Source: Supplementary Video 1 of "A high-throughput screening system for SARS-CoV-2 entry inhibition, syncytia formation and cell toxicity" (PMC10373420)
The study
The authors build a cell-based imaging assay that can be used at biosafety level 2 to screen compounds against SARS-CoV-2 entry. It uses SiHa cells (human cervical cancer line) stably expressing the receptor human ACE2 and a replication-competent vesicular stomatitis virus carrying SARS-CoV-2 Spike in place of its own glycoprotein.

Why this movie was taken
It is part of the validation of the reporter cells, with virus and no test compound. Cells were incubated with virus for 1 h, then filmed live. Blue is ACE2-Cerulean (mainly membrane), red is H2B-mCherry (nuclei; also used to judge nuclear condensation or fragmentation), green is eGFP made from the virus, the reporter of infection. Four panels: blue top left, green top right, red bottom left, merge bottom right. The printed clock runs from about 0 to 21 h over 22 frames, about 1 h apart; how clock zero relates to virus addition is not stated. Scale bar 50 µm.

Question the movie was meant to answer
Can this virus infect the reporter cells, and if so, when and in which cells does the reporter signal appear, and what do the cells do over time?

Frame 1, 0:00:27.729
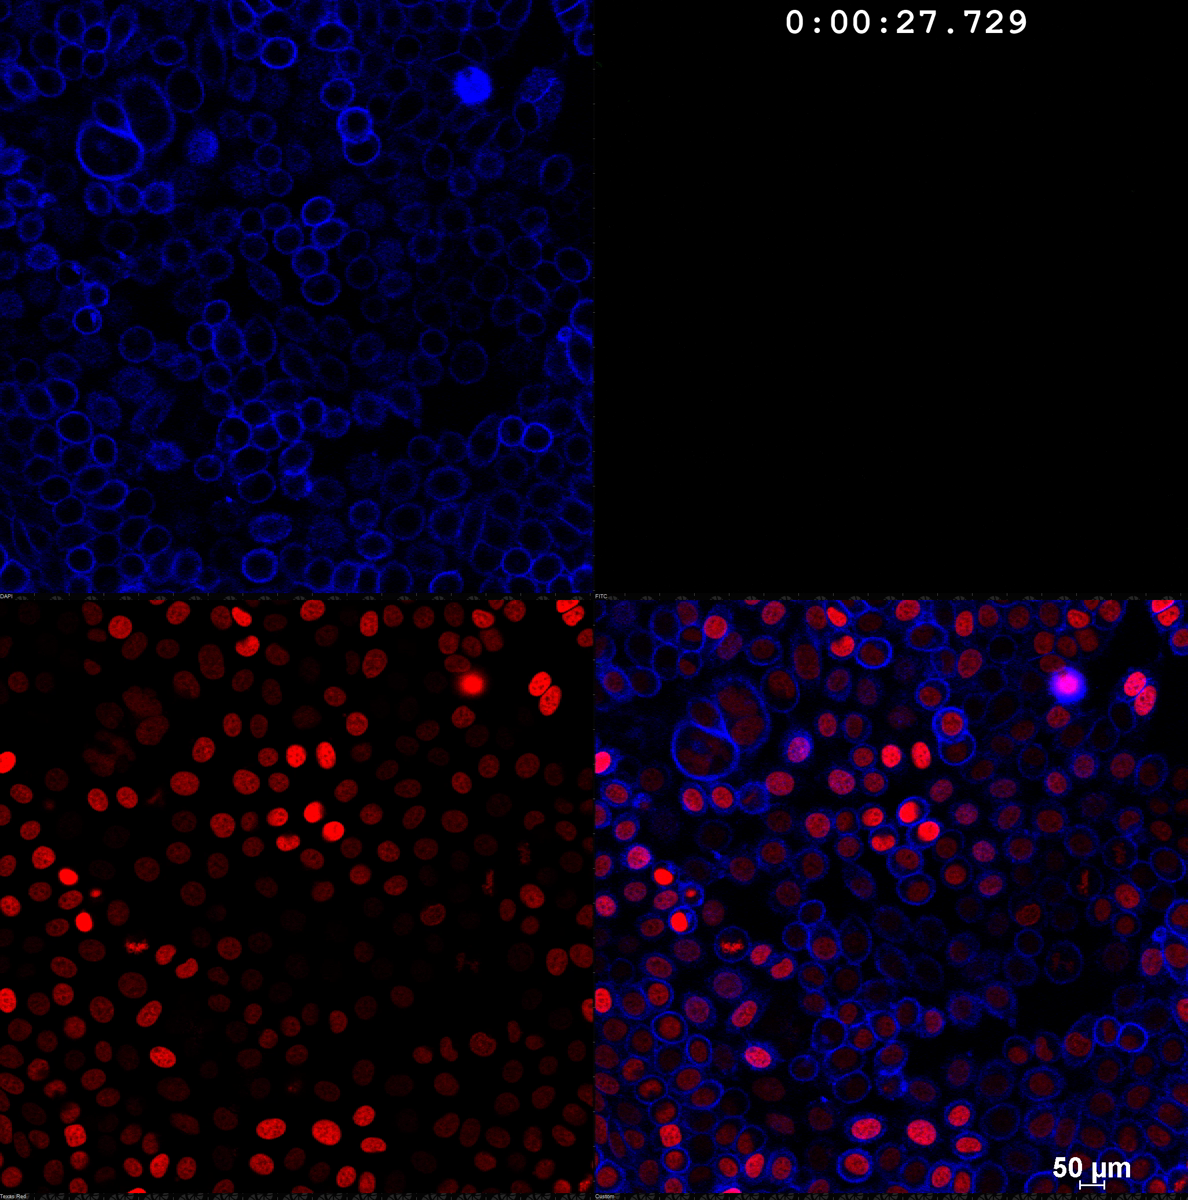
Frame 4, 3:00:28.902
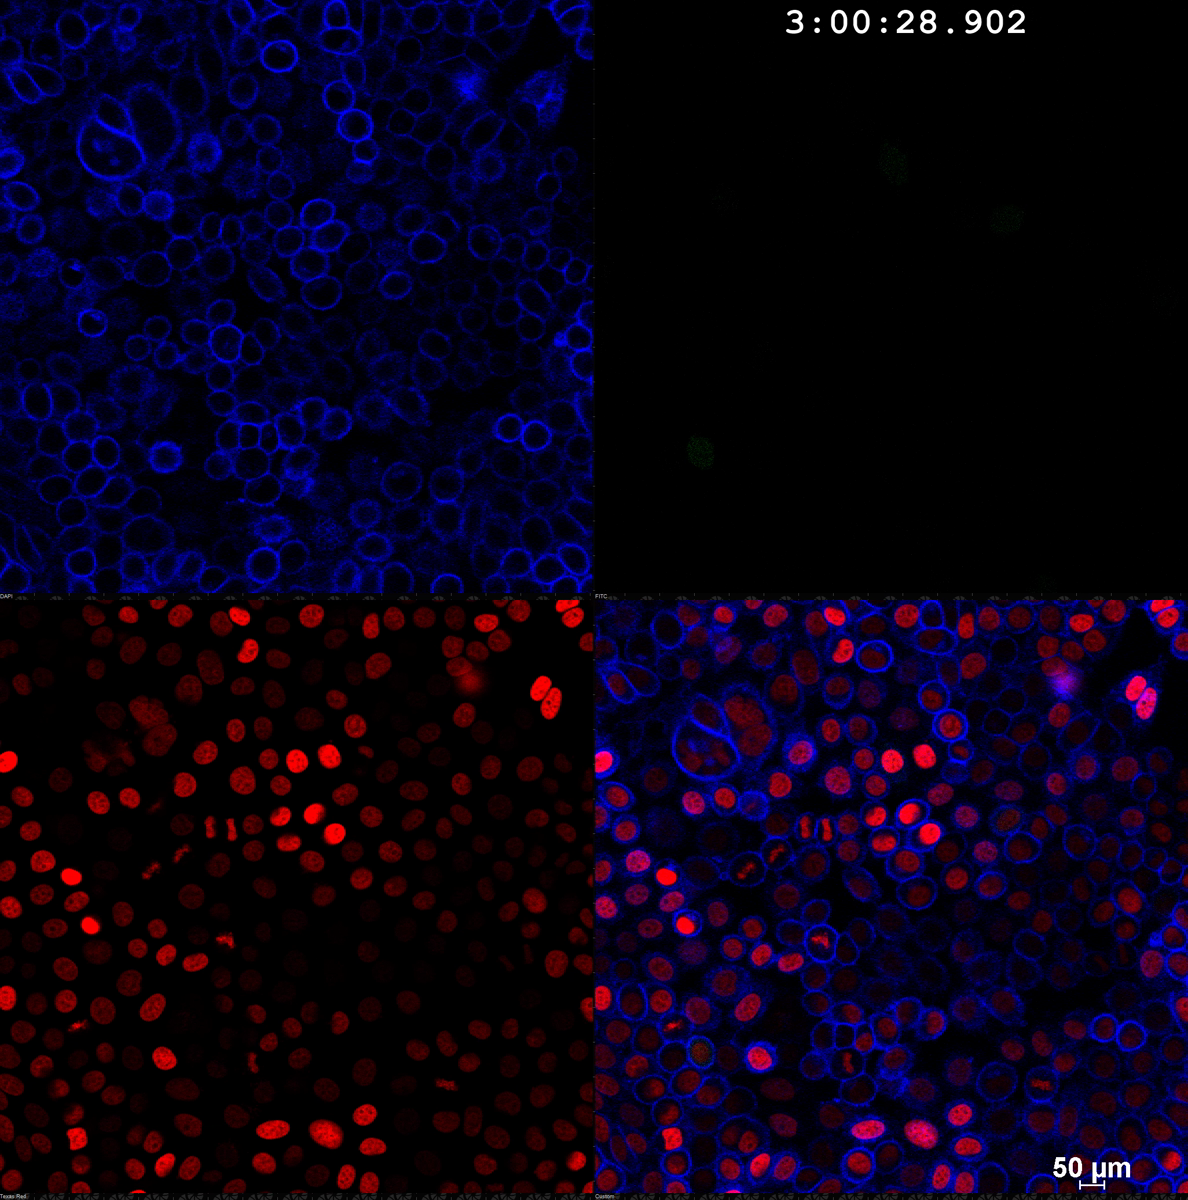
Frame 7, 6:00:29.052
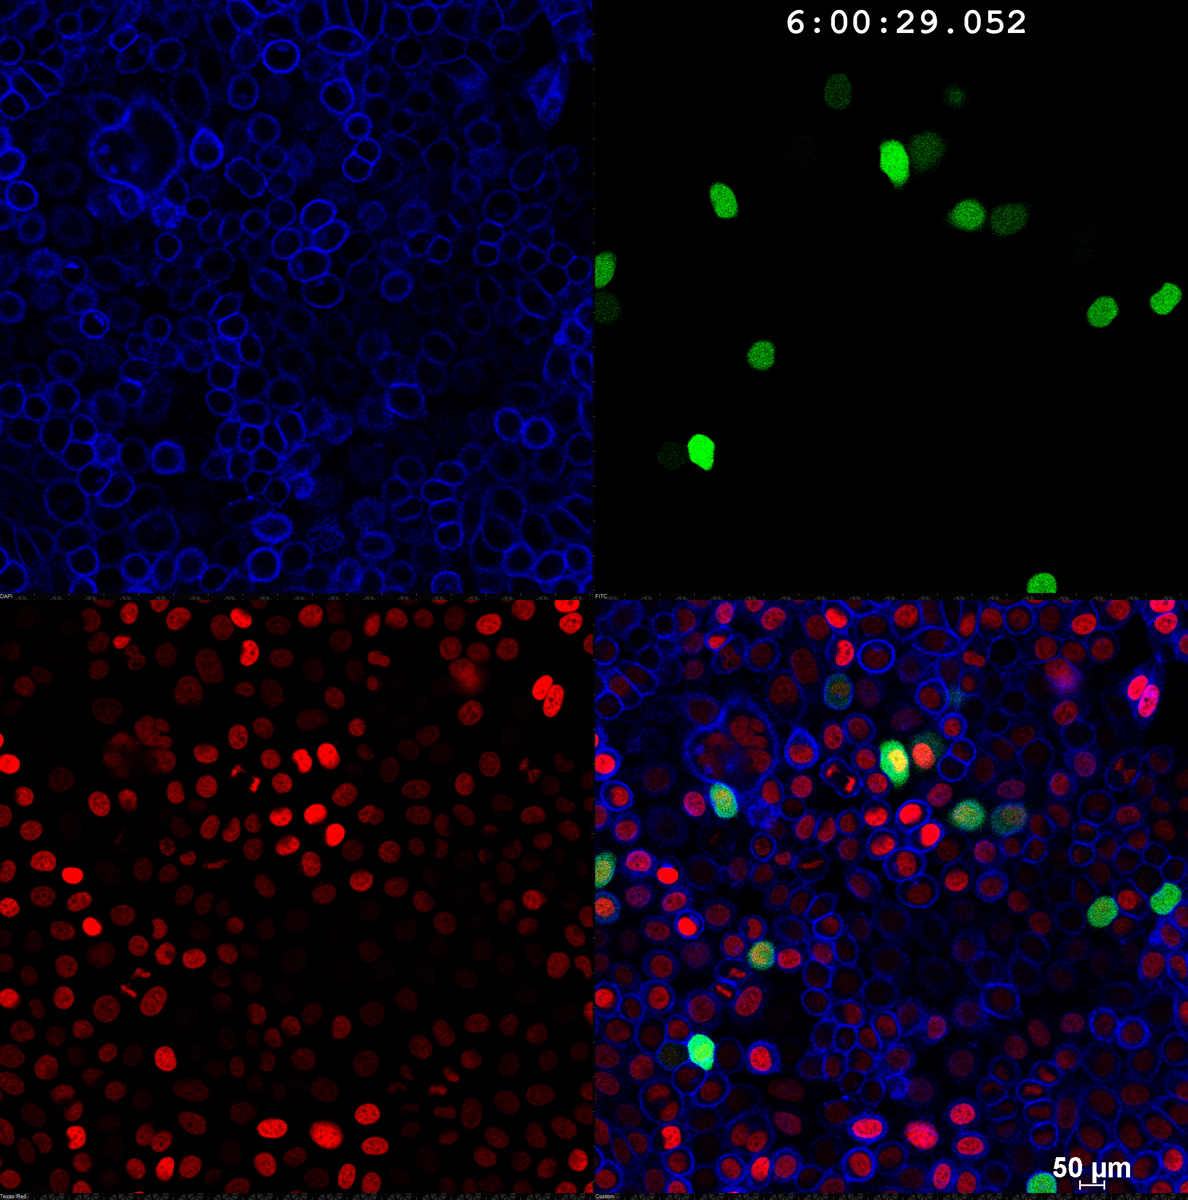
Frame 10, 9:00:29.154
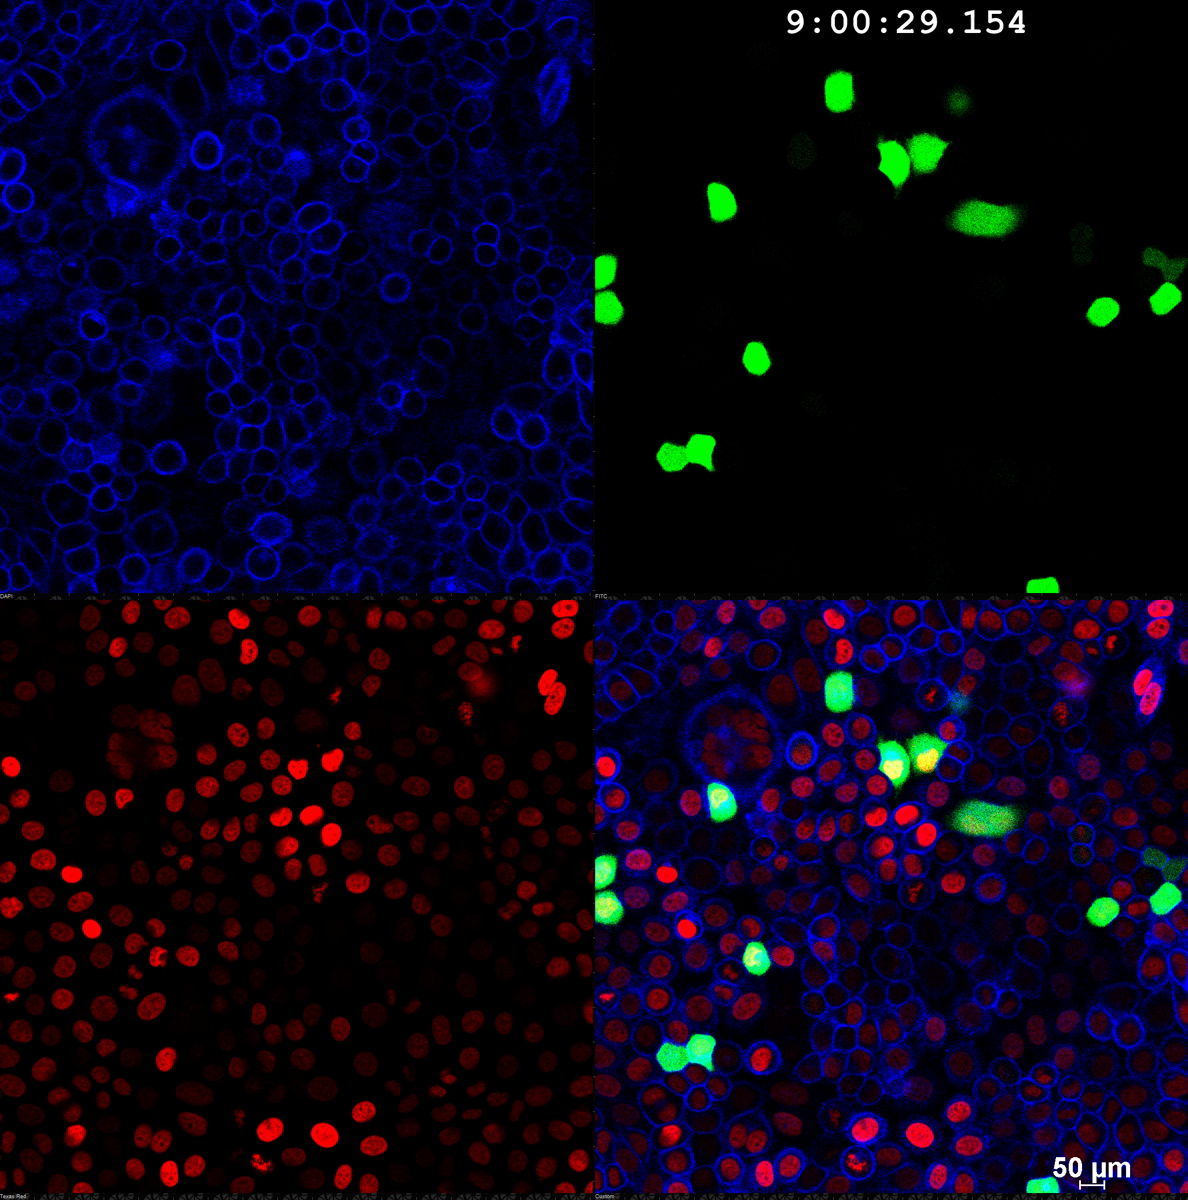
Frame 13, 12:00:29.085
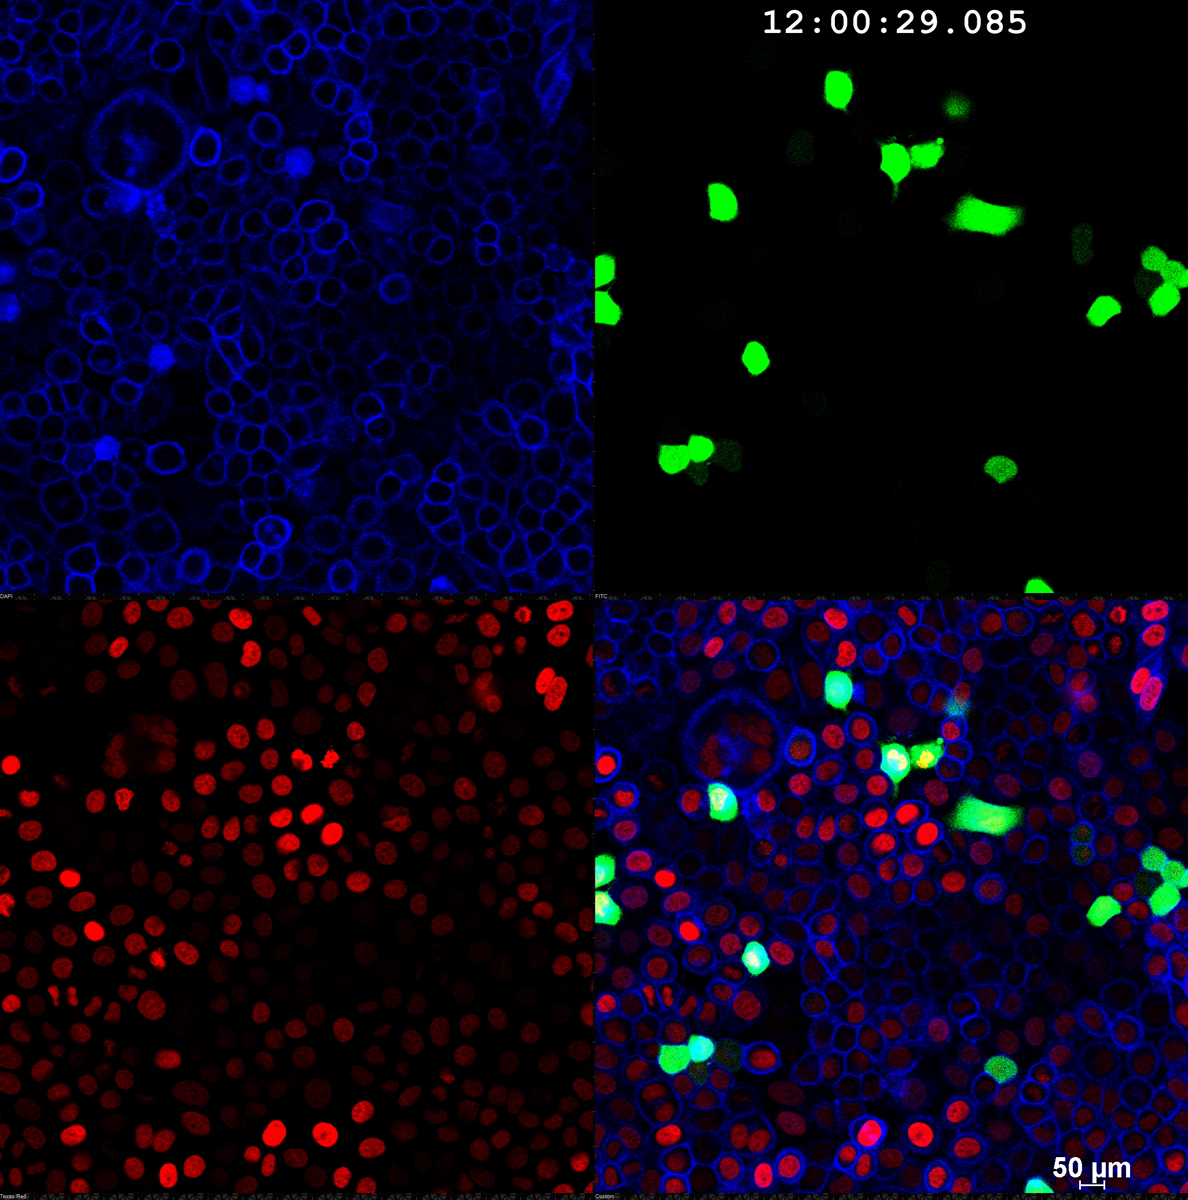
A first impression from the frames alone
A giant cell opens an internal ACE2 boundary and absorbs a neighbour without ever showing eGFP. Seen: the ACE2-Cerulean partition inside the giant cell opens between 3 and 4 h and does not return. A small neighbour is absorbed between 8 and 9 h, and the dim nuclei gather. eGFP stays at background to the end. Known: Spike on incoming particles can bridge ACE2 cells without viral gene expression, but usually early after virus addition. Inference: an 8-9 h event is late for inoculum Spike, so a low-expressing or reporter-defective infection, Spike passed from neighbours, or virus-independent merging (unstable polyploid cell, or opening of a cell-in-cell compartment) are alternatives. If virus-driven, an eGFP readout would miss some fusion events in this assay.

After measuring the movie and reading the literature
Giant cells merge without showing the infection signal
In one cluster in a virus-treated dish, two abnormally large cells and then a smaller one merged into a giant cell that never showed the green infection signal; the merging is clear, but its cause is untested, and an unstable multinucleated cancer cell is somewhat more likely than a hidden effect of the virus.

The tests that would name a cause are absent: no mock-infected giant, Spike block, stain or z-stack. What follows is one cluster in one movie.

Near the upper left of the field three compartments abut at the start: a round one with a lobed nucleus, a larger one with two big nuclear bodies, and a small cell in the notch. The nuclei are among the largest of about 270, before any eGFP appears, and the two large compartments are the only compact outlines of their size in frame 1. An abnormal multinucleate cluster therefore predates visible infection.

The merging is real. The ACE2 wall between the large compartments falls from 212-244 grey levels to 56-85 between clock 3 and 4 h, while the small cell's wall in the same plane remains; drift is below a pixel. The small cell stays ringed to frame 9 and is inside by frame 10. Area is conserved at that second step, but falls 12-15% short at the first. Nuclei then ring a central ACE2 mass.

The eGFP claim holds within compressed 8-bit video: the giant reads 0.015-0.026 of 255, while the same measure follows an adjoining weakly infected cell from 0.05 to 44.5.

A neighbour touching the giant becomes saturated with eGFP, yet none enters the giant over about 17 h. I first read this as evidence against Spike. A count removes most of its force: of 20 eGFP-negative nuclei beside infected cells at frame 9, only 3 showed an abrupt rise, and 7 of 15 tracked to the end did not turn green. One non-fusing contact is ordinary.

I still favour an unstable polyploid cancer cell whose nested or incompletely separated compartments opened, at about 50%. Membrane loss and nuclear gathering inside giant cancer cells is documented live (PMC9957731). Against this, no division was seen, the nuclear ring resembles the eGFP-positive syncytium of the control movie, and the line carries ACE2 and TMPRSS2. Weak infection and particle-driven fusion keep about 25-30% between them.

None of five other movies repeats the event, and the mock movie is too small to be a control. My screen for other silent mergers missed the known one and is void. The paper defines syncytia as eGFP-positive; Figure 2 pictures the merged giant without comment. The modest lesson is that one multinucleate ACE2 outline arose without visible eGFP, so matched mock fields are needed before counting outlines as viral fusion.

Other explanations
1. Infection with Spike but eGFP below display, or reporter-defective genome: about 0.15. For: thresholded video; syncytium-like form. Against: no eGFP rise in 21 h. The lack of further fusion is weak evidence against.

2. Fusion by Spike on incoming particles: about 0.15. For: ACE2- and TMPRSS2-positive line; first merger early, before the paper's 12 hpi syncytia. Against: no other such merger noticed among ordinary cells, but my systematic screen failed its positive control, so this is not a counted null; second step is about 9 h in.

3. Spike passed from infected N: about 0.05. For: N touches L and its first faint signal (frames 3-4) coincides with the L/R loss. Against: N itself did not fuse; the S/R interface is away from N.

4. Spontaneous fusion of unrelated cells, including any HPV16 E5 effect: about 0.1. For: spontaneous fusion 0.2-0.4% in two other lines; E5 can fuse cells. Against: two steps in one special cluster; E5 in these cells is unknown.

5. Partition left the focal plane: about 0.05. For: a boundary appears between two cells in MOESM7 during filming; 12-15% area shortfall at the first step. Against: S/R wall stays sharp in the same plane, the S step conserves area, nuclei reorganise across the former wall.

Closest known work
Nearest: PMC9957731 (opened by passages). Live LCK-GFP/H2B-mCherry imaging of polyploid giant cancer cells; membranes of internal 'fecundity cells' dissolve and nuclei gather and fuse. Same: compartments lost and nuclei gathered in a giant cancer cell without virus. Differs: ovarian-type organoids, nuclei fuse. Left as new here: only one SiHa example, inside an infection assay, without eGFP.

PMC6721694 (opened by passages): cancer cell pairs fuse spontaneously at 0.2% and 0.4%, more after heat; average duration 47-124 min. Differs: other lines, not nested giant compartments.

PMC2949840 (opened by passages): HPV16 E5 causes cell-cell fusion; SiHa is an HPV16 line (established knowledge), E5 not shown here.

PMC10384293 (opened by passages): cells expressing Spike fuse even without ACE2; not a test of particle fusion.

PMC10507024, PMC8104966 (abstracts only): Spike/ACE2 syncytia by co-culture. Fusion by incoming SARS-CoV-2 particles was searched for; no paper on it retrieved.

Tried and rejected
Non-fusion with infected N as strong evidence against Spike: rejected after counting contacts (3 of 20 abrupt rises at frame 9, 3 of 26 at frame 11, 2 of 25 at frame 13). Whole-field screen for other eGFP-negative mergers: 5,513 pair-time tests gave 1 candidate, a dividing cell near its neighbour, but the screen did not recover the known giant event, so it counts for nothing. Focus and drift: steady, neighbouring boundary kept. Hidden weak eGFP: background within display limits. Wall reappearing: later blue rise is a central mass. Fixed S/R profile falls already in frame 9 because S shifted; images date the loss to frames 9-10. Mock movie: too few cells, no giant. Scale bars disagree between movies and figures, so sizes are in pixels.

